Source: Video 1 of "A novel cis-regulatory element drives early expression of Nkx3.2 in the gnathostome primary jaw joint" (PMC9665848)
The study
The authors look for non-coding DNA near the gene nkx3.2, which encodes a transcription factor that inhibits chondrocyte maturation. They test whether one such sequence, named JRS1, acts as an enhancer, using transgenic reporter zebrafish and a deletion of the sequence.

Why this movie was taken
To follow the zebrafish JRS1 reporter in a living embryo. The embryo is double transgenic: membrane-tagged mCherry (magenta) is driven by zebrafish JRS1, and sox10:egfp (green) labels neural crest-derived populations, including those forming the pharyngeal arch cartilages. Lateral view, live confocal imaging of an anaesthetised embryo embedded in agarose, from 44 to 71 hours post fertilization; a grey image shows the body outline. The printed clock runs from 0 to about 27 h (days:hours:minutes:seconds). Scale bar 250 µm. The inset, bottom left, is a still in situ hybridization for nkx3.2 mRNA in a different, wild-type embryo at 56 hpf; its arrowheads mark expression of the native gene.

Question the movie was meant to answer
Where in the embryo is the JRS1 reporter active, and does its signal change over this period?

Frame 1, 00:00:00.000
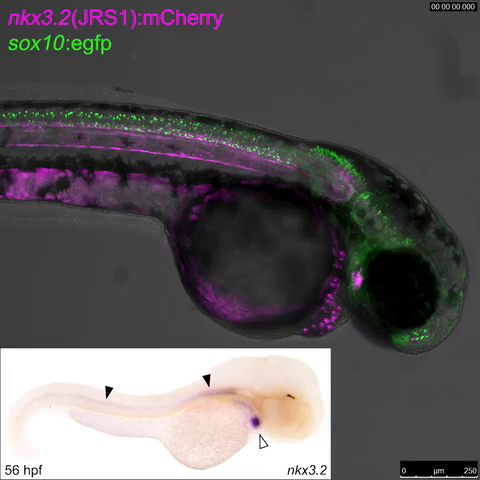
At 44 hpf, the embryo's pharyngeal arches hold neural crest-derived mesenchyme that is about to form the larval jaw. In zebrafish generally, the first arch gives rise to the upper palatoquadrate and lower Meckel's cartilage. Between them nkx3.2 restrains chondrocyte maturation; without it the two cartilages fuse (PMC8376051). The experiment asks whether JRS1 alone can direct expression to such cells; membrane mCherry reports its activity, while sox10:egfp provides the neural crest context.

JRS1 is already active in a compact, bright cluster of cells within the sox10-positive arch tissue just behind the eye, probably the prospective jaw joint. The cluster's position resembles the strong ventral patch of native nkx3.2 mRNA in the inset, though that is a different, older embryo. No shaped cartilages are distinguishable yet. EGFP also marks the otic vesicle wall, cells along the spinal cord and tissue near the nose.

mCherry also lines the trunk axis, probably at the notochord borders, and lies diffusely in the tissue just behind the ear. Both broadly match the inset's axial arrowheads, and nkx3.2 is known around the anterior notochord (PMC8376051). Rounded mCherry-bright cells over the front of the yolk are probably hatching gland cells; their signal, and that along the yolk and its extension, could be autofluorescence or off-target reporter expression, and has no obvious counterpart in the inset.

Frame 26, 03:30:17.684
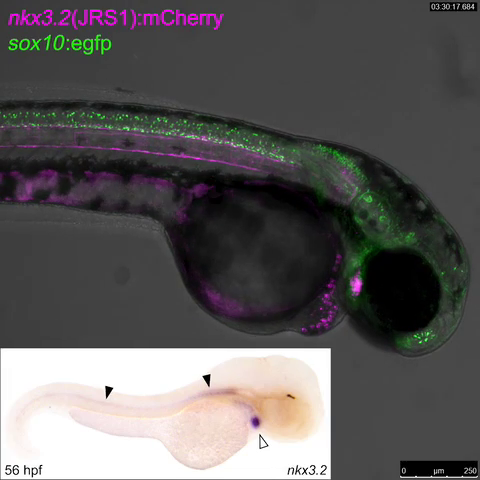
The prospective jaw-joint cells keep JRS1 active over these three and a half hours, to about 47.5 hpf. Their cluster becomes a denser, more uniformly bright patch, its brightest part enlarging by roughly half, still within sox10-positive tissue behind the eye. It also shifts about 16 µm ventrally along the eye, probably carried by growth of the arch. Membrane mCherry is probably being made faster than it is lost, though more expressing cells, tighter packing or a small shift in depth could contribute. Because mCherry is long-lived, the rise shows accumulation rather than the enhancer's moment-to-moment output. The surrounding arch still shows no distinct cartilage.

The other mCherry sites fade instead, so the jaw gain is not a general brightening. Signal on the distal yolk extension and behind the ear falls by roughly half, and the presumed hatching gland cells dim by about a quarter while staying conspicuous. The ventral notochord border also weakens but remains clear; the dorsal one is now fainter. Since sites that match native nkx3.2 fade along with the yolk, fading alone cannot identify off-target signal: bleaching, deeper tissue, pigment or falling JRS1 activity could each explain part of it.

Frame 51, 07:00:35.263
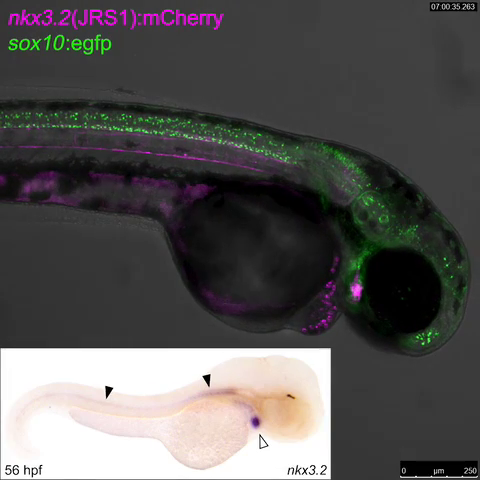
The prospective jaw-joint cells keep JRS1 reporter signal as a single compact group to about 51 hpf, while the group shifts gradually, by roughly 16 µm more, along the back of the eye toward the ventral side of the head. The eye moves much less, so growth and reshaping of the first arch probably carry these cells; active migration is possible but cannot be judged without tracking them. The group has a broad, bright core with a narrow dorsal tail and a fainter ventral fringe. This could mean rearrangement, newly expressing cells or a different optical section.

Just dorsal to the tail, sox10-positive cells brighten and the first bright beads appear in a short row. In other zebrafish, rising sox10:egfp accompanies cartilage differentiation, which starts in the upper jaw by 48 hpf (PMC4207671), so chondrogenesis is probably beginning here while JRS1 signal stays ventral. A sox10-positive wedge also emerges behind the ear at the fin base, probably early pectoral skeleton, without mCherry.

Distal yolk-extension and ventral yolk signal fade further, but signal where the extension joins the yolk ball does not. The tissue behind the ear and the dorsal notochord border lose mCherry too; the ventral border persists as a thin line, and the presumed hatching gland cells remain.

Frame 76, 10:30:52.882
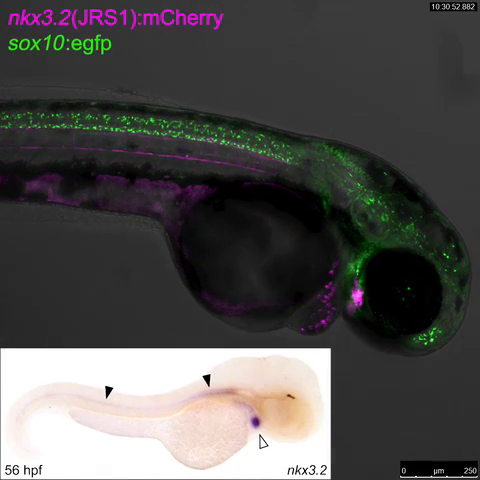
The prospective jaw-joint cells remain strongly JRS1-reporter positive to about 54.5 hpf, close to the inset's stage, and their bright core still resembles the native nkx3.2 patch. The core moves roughly another 15 µm ventrally behind a nearly stationary eye, keeping its narrow dorsal tail, so continued growth and reshaping of the first arch probably carry the cells as a group.

A second, dimmer and more diffuse mCherry domain emerges gradually on the ventral, yolk-facing side of the core from about 52–53 hpf, perhaps developing from the earlier faint fringe. These could be neighbouring arch cells newly accumulating reporter, or labelled cells carried out of the group. Its blur also fits deeper tissue, even the opposite jaw joint, coming into view as the head reshapes, so it is not firm evidence that JRS1 activity has spread.

Dorsal to the core, sox10-positive cells now form a distinct beaded column in line with the mCherry tail, and a thin sox10-positive strand runs beside the tail along the eye. The single-file look suggests chondroprogenitors stacking, as precartilage cells do by intercalation at this age (PMC4207671), though the element cannot be named. The ventral notochord border and dimming hatching gland cells stay labelled; mCherry behind the ear is almost gone.

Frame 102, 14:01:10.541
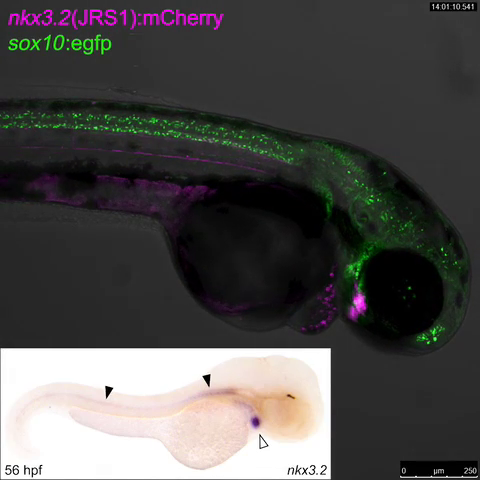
JRS1 reporter activity at the prospective jaw joint now occupies two adjoining groups of cells at about 58 hpf. The yolk-facing domain, a dim haze at the previous time point, brightens gradually and gains a grainy, cell-scale texture, with a notch separating it from the still brighter core. The core moves ventrally by roughly 20 µm behind the eye with its neighbour alongside, so growth of the arch probably carries them as connected tissue.

The sharper texture strengthens the case for real labelled cells over out-of-focus haze, but cannot tell cells newly accumulating mCherry from labelled cells displaced out of the core, or from deeper cells, even of the opposite joint, coming into focus.

Dorsal to the core, the sox10-positive beaded column and the tissue around it brighten further, and the narrow mCherry tail still reaches toward them, consistent with cartilage differentiation continuing just outside the JRS1-rich cells. The wedge at the pectoral fin base also brightens without mCherry, so JRS1 is not simply reporting chondrogenesis. The presumed hatching gland and the ventral notochord border keep dimming, whereas mCherry where the yolk extension joins the yolk holds steady.

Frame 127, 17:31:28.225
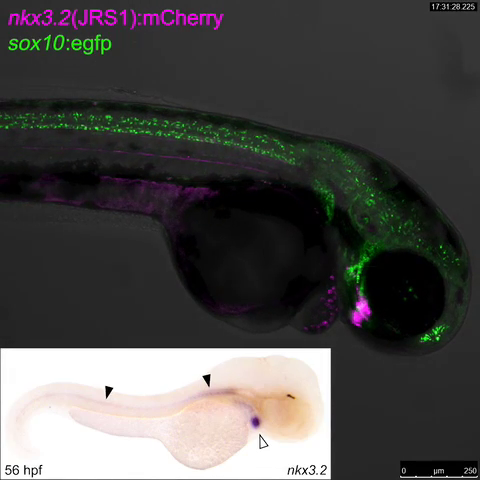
At about 61.5 hpf, the prospective jaw-joint region has two strongly JRS1-positive groups of cells instead of one dominant core. The yolk-facing group brightens steadily until it nearly matches the core, with firmer edges. This makes out-of-focus haze less likely, although labelled cells moving into the optical section could still explain the gain. Otherwise its cells are accumulating mCherry, perhaps because JRS1 switched on in them later. A thin EGFP-richer line now runs from the notch between the groups toward the eye, so a real tissue boundary probably separates them. The two groups may flank the future joint, but their identities cannot be read here.

The core shifts roughly 12 µm ventrally and 9 µm rostrally, and the groups again move as connected tissue.

Dorsally, the sox10-positive beaded column persists beside the thin JRS1-positive tail, and the tissue around it brightens into a denser mass, probably an upper-jaw or adjacent second-arch cartilage. Strong JRS1 signal stays ventral to it. A small mCherry spot becomes visible at the yolk-facing edge of this mass from about 59–60 hpf; it could be a minor second JRS1 site or labelled cells entering the optical section.

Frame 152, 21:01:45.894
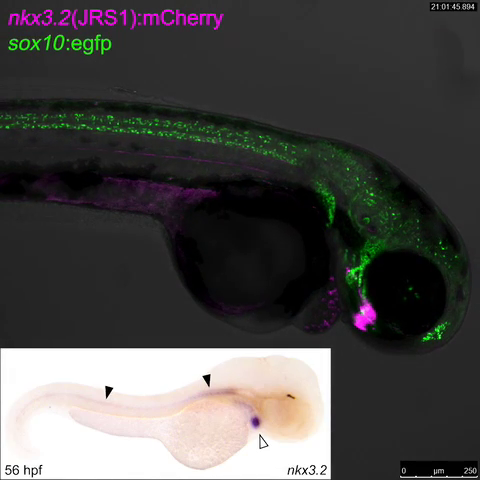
The prospective jaw-joint cells keep accumulating JRS1-driven mCherry to about 65 hpf, and the two groups now abut as one broad two-lobed domain. The domain's labelled area grows by nearly a fifth, and the yolk-facing group matches the older core in brightness. A small EGFP-richer pocket and the fine EGFP-richer line extending from it still mark the border between them, so the groups touch rather than blend. Continued reporter synthesis or more labelled cells would explain the growth; the brightest parts reach the display ceiling, so further gains there are hidden. The core moves roughly another 14 µm ventrally and 16 µm rostrally, beneath the eye.

Dorsally, sox10-positive cells brighten and the beaded column persists, supporting ongoing cartilage differentiation. Short sox10-positive bars behind this mass, probably gill-arch cartilages, become clear and carry little mCherry. The mCherry tail resolves into fine lines beside the column, probably membranes of elongated cells connected to the joint domain.

The small mCherry spot at the yolk-facing edge of the dorsal mass brightens and enlarges. From about 63–64 hpf another isolated spot appears just ventral to the joint domain, on its eye-facing side. Either could be newly expressing cells or labelled cells entering the optical section.

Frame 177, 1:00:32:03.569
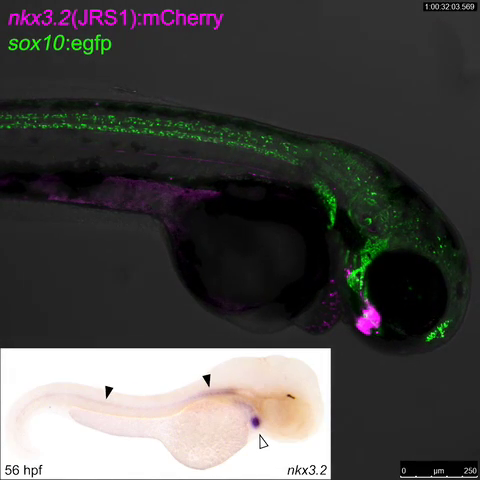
The prospective jaw-joint cells keep strong JRS1 reporter signal to about 68.5 hpf, and their domain is still enlarging: its labelled area grows by nearly another fifth, to about 5,500 µm², and more of it reaches the display ceiling. Continued mCherry accumulation or additional labelled cells would explain this, though stronger blur around a brighter patch could contribute, and long-lived mCherry cannot reveal the enhancer's current output. The two lobes remain divided by the EGFP-richer pocket and line, as if two joint-facing cell groups meet there. The core drifts about 8 µm ventrally and 12 µm rostrally, probably carried by continued lower-face growth.

Sox10-positive tissue becomes better defined around the joint. Dorsally it brightens into a firmer-edged mass with the beaded column intact, consistent with cartilage differentiation. On the domain's ventral, eye-facing side, EGFP becomes clearer around the brightening isolated mCherry spot, perhaps chondroprogenitors of the forming lower jaw or tissue entering the optical section. JRS1 signal remains concentrated between these territories, as expected for a joint-associated enhancer.

The minor dorsal mCherry site grows from a spot into a small irregular cluster, which makes real labelled cells more likely. The presumed hatching gland signal dims further.

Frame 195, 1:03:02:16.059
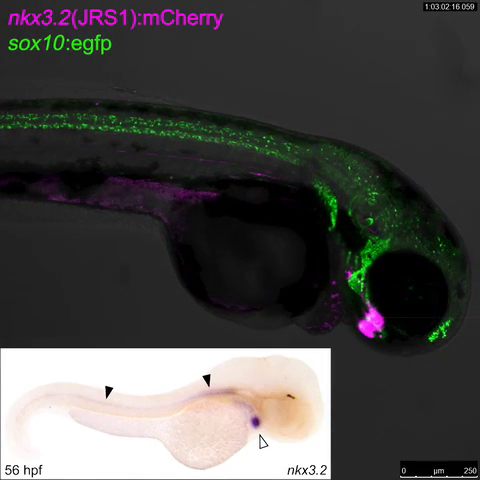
The prospective jaw-joint cells end the movie at about 71 hpf strongly JRS1-reporter positive, in one compact two-lobed domain that is still enlarging, though more slowly: its labelled area grows by about 8% in these two and a half hours. The core drifts another 10 µm or so ventrally and rostrally, while the dorsal mCherry tail looks longer and thinner, probably stretched as the lower face grows. The EGFP-richer line between the lobes remains, and may mark the interface where the joint will form.

Dorsally, sox10-positive cells keep their firm-edged mass and beaded column, consistent with chondrocyte stacking, and the small mCherry cluster at its yolk-facing edge persists. Ventrally, the EGFP patch around the isolated mCherry spot becomes slightly clearer, perhaps early lower-jaw cartilage. JRS1 signal thus stays concentrated between two sox10-positive territories, where a joint would form.

Across the recording, the reporter is active from the start, and its joint domain strengthens and enlarges about fourfold in area without reaching a clear plateau. That supports joint-associated enhancer activity, but long-lived mCherry, partly at the display ceiling, cannot show whether JRS1 is still driving transcription at the end.

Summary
In the zebrafish jaw, nkx3.2 holds cells between the developing upper and lower first-arch cartilages back from chondrocyte maturation, so they can form a joint. At 44 hpf (clock 0), JRS1 already drives mCherry in a compact cell cluster within sox10-positive arch tissue behind the eye. The cluster becomes denser by 47.5 hpf and shifts ventrally throughout the movie, by roughly 110 µm in all, and rostrally in the second half, probably carried by lower-face growth. A second, yolk-facing group appears dimly from about 52–53 hpf, gains cell-scale texture by 58 hpf and nearly matches the first by 61.5 hpf. By 65 hpf the two abut as one two-lobed domain, divided by a thin EGFP-richer line, which keeps enlarging to 71 hpf.

Meanwhile, dorsal sox10-positive cells show first beads by 51 hpf, a clear beaded column by 54.5 hpf and a firm-edged mass by about 68 hpf, consistent with cartilage differentiation. A fainter sox10-positive patch emerges ventrally late on. JRS1 signal therefore stays strongest between two territories, where a joint would be expected. mCherry at the notochord borders, behind the ear, over most of the yolk and in the presumed hatching gland declines.

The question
JRS1 is most active in the prospective jaw joint, with weaker, fading signal at the presumed notochord borders and just behind the ear. The jaw signal is present from clock 0, strengthens and enlarges about fourfold in area, and is still growing slowly at 27 h; the frames at 0, 7, 14, 21 and 27 h show this.

The movie answers clearly where the main head signal lies and that it increases. It answers only partly whether enhancer activity changes, because stable mCherry accumulates, the brightest parts reach the display ceiling and tissue can shift in depth. Joint identity rests on position and resemblance to the inset's nkx3.2 patch. The presumed hatching gland and yolk signals may be autofluorescence or off-target expression. One embryo cannot show how reproducible the pattern is.

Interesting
1. The joint domain gains a second group of cells around 53–61 hpf, and a fine EGFP-richer line still separates the two groups at the end. They may belong to the two sides of the future joint, with JRS1 switching on later in one, or labelled cells may move there. The retroarticular process, lost in nkx3.2 mutants and visible from 3 dpf (PMC8376051), is one possible fate. I am fairly sure of the gain, unsure of its cause. Three-dimensional tracking with a photoconvertible JRS1 reporter would separate these.

2. Notochord-border mCherry weakens while jaw signal rises, the dorsal border first, and signal behind the ear is almost gone by 54.5 hpf although the inset still shows native axial expression at 56 hpf. JRS1 could act only transiently along the axis, but the hatching gland and much of the yolk signal fade too, so bleaching or depth could explain the loss. Confidence is low to moderate; staged in situ hybridization for mCherry and nkx3.2 mRNA would test it.

3. A thin mCherry tail reaches from the joint toward the dorsal sox10-positive tissue, and a separate site at that tissue's yolk-facing edge grows from a spot at about 60 hpf into a small cluster by 71 hpf. They could be perichondrial or connective-tissue cells and a minor second expression site. Confidence is moderate for the growth, low for identity; independent insertion lines and co-labelling with cartilage and connective-tissue markers would help.

